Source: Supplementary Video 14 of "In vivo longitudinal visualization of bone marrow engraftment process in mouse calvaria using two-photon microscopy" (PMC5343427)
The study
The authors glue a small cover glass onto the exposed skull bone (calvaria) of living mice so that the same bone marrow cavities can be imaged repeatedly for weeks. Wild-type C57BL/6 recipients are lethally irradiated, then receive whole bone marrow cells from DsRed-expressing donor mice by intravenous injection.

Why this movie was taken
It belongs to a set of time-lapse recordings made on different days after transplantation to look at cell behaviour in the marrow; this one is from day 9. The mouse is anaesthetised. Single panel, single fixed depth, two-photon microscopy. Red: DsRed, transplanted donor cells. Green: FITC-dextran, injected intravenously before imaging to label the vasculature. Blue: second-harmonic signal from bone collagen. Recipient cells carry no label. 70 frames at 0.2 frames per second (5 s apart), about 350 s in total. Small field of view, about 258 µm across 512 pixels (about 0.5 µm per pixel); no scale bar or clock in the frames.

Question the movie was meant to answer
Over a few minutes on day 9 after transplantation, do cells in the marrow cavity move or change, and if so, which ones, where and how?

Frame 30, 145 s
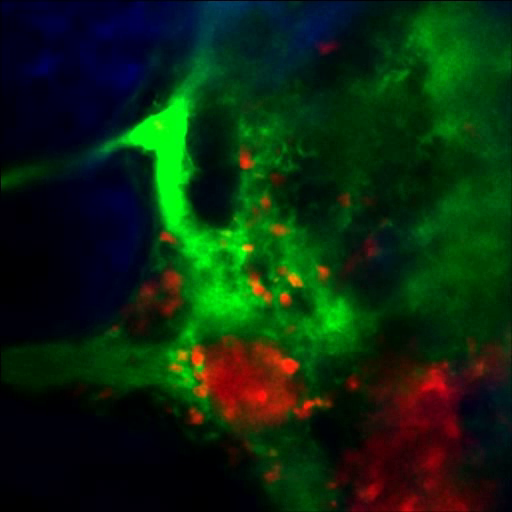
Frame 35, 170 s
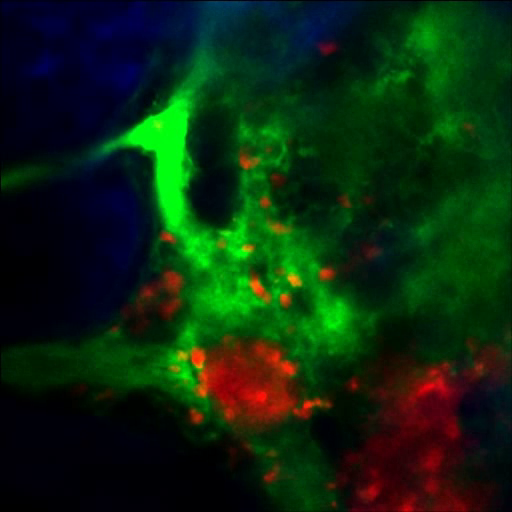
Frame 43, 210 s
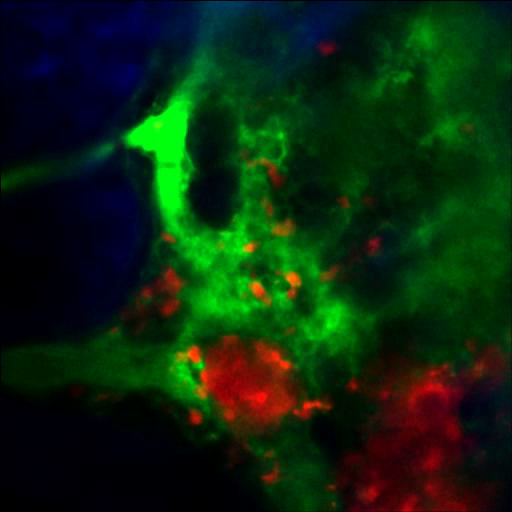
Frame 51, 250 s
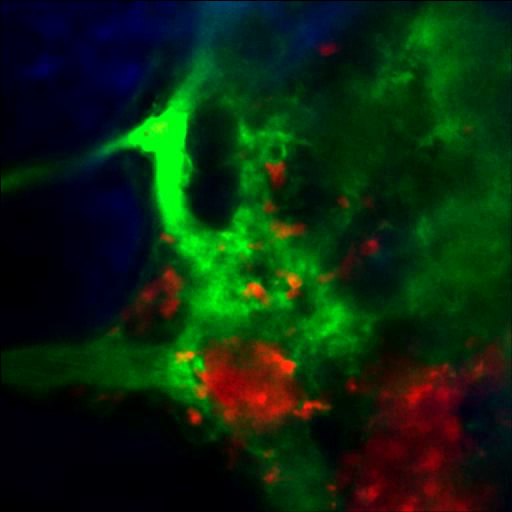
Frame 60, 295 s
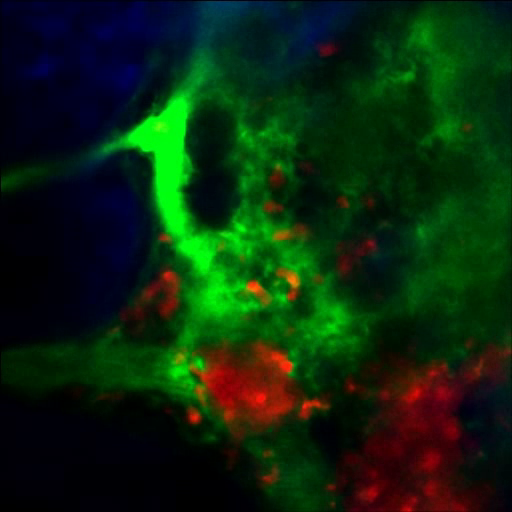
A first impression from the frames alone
One donor cell pours along a curved path to dock beside a resident donor cell. Seen: a cell beside the oval sends out a lobe at about 155–160 s, becomes a curved strand by 195–210 s, and its signal ends about 15 µm away as a wedge against a dimmer donor cell by 235–250 s. Inference: amoeboid migration with cell contact at the end, while most neighbours only reshape. Why this cell moves, and whether the resident attracts it, is unexplained.

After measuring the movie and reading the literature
Donor cell squeezes past another donor cell
In a mouse's bone marrow nine days after transplant, one donor cell thins into a curved strand, moves about 15 µm through the tissue in under two minutes and meets a dimmer donor cell, but most of the added signal is gone from that spot within about a minute and a half, so it probably did not settle there.

What cannot be tested comes first: with one colour, one plane and one event, these data cannot show which cell left after the contact, what type it was, or whether the resident attracted it.

One donor cell (1 of 1 event, one mouse) in the leaky stroma beside the dark oval thins into a curved strand and reassembles about 15 µm away. The pixels support this. A lobe appears at 135-150 s, its edge advances steadily, and at 200 s it meets a dimmer donor cell. Along the curve the signal's centre moves at about 16 µm/min. The start loses about 33 units of red signal and the far end gains about 29, while a tail retracts behind. Bone and local marrow barely shift in that period. Against a strict one-plane account, the summed signal nearly doubles before the move and dips by a third during it, so the cell also moves or spreads in depth.

The docking does not hold well. Contact lasts from 200 s to about 300 s, and the far signal stays high for only about 55 s before falling from 35.0 to 9.7 by frame 63, leaving a cell of similar brightness where the resident sat. A faint process leaves the wedge from frame 52 and a dim object moves on to the right. Departure is the likeliest reading, about 65%. Against it, the moving object carries at most about a quarter of the visitor's signal, the remaining cell later brightens to nearly three times the resident's first level, and a small tissue shift coincides with the start of the loss. A partial stay or a change of places remains open.

The strand skirts a dextran-rimmed round cell, so squeezing round an obstacle is a fair inference. Neutrophils are known to follow paths of least resistance between stromal cells, and transplanted progenitors change shape while moving. Neighbours also shift. None of four other time-lapse movies shows a clear counterpart, but they are poorly suited to show one.

The nearest known result is the source paper itself. Fig. 4b arrow 1 marks this cell's lobe, strand and wedge, and the text reports migration with shape change. What is left is the contact and its aftermath, and a 300 s arrow that seems, by eye, to sit on the resident. The finding is real, already in the paper, and ordinary in kind.

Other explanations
(1) Different cells entering and leaving one plane: against, the edge advances steadily, the strand is connected and gain nearly matches loss; for, the total varies nearly two-fold and there is one plane. About 8%.
(2) In-plane drift: bone 0.1 px or less and resident fixed while the cell moves about 29 px. About 1% for the passage. For the later loss of signal, a small tissue shift (0.75 to 1.75 px, frames 49-52) coincides, so a focus change may contribute; about 10%.
(3) Lasting or partial stay, or the two cells changing places: the far cell ends at about 16-17 units against 6 before contact. About 25%.
(4) Attraction or signalling by the resident: untested, one event. Under 5%.
(5) Transfer of cytoplasm or fusion: most signal leaves again by frame 63. About 2%.
(6) Passive carriage by flow: extending tip and retracting rear argue against it. About 4%.

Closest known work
Nearest: PMC5343427 (source, opened): the same cell and event, migration with shape change. Left as new: only the contact with the dim cell, the later loss of signal, and a possible slip in the 300 s arrow.
PMC5669471 (opened, passages): DsRed/H2B-GFP donor cells in mouse calvaria, day 3, 6-min intervals; two cells migrate in a vascular sinus towards a cluster. Differs: intravascular, coarser in time.
PMC4649139 (opened, passages): transplanted HSPCs change shape while moving and round up when stopped. Differs: purified cells, hours of tracking, to day 6.
PMC9038224 (opened, passages): review; neutrophils follow paths of least resistance between stromal cells. General, not this setting.
PMC11466647 (opened, passages): marrow B-lineage cells at a mean 3.6-3.8 µm/min, sampled every 30 s over an hour, so not directly comparable with a short burst here.
PMC12307229 (abstract only): leukocytes push open a path in dense tissue.

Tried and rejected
Drift, splice and saturation: rejected as causes of the passage. The half-threshold 'tip' along the kymograph failed because it picked up the resident; replaced by the connected object's edge. Two of the four control boxes in a check were empty and the third declined by about half (15.1 to about 8), so only the large cluster serves as control. Resident centroids for frames 1-17 in a check are contaminated by the cell below and were not used. The cross-movie 'changing red pixels' fraction was not used: day 4 has only 817 red pixels and scored highest (0.89). Search for neutrophil speed in marrow gave no usable open paper. My first draft said contact lasted under a minute; contact in fact runs from 200 s to about 300 s, with the bulk present for about 55 s. 'Most neighbours only reshape' is too strong, but I did not count movers.

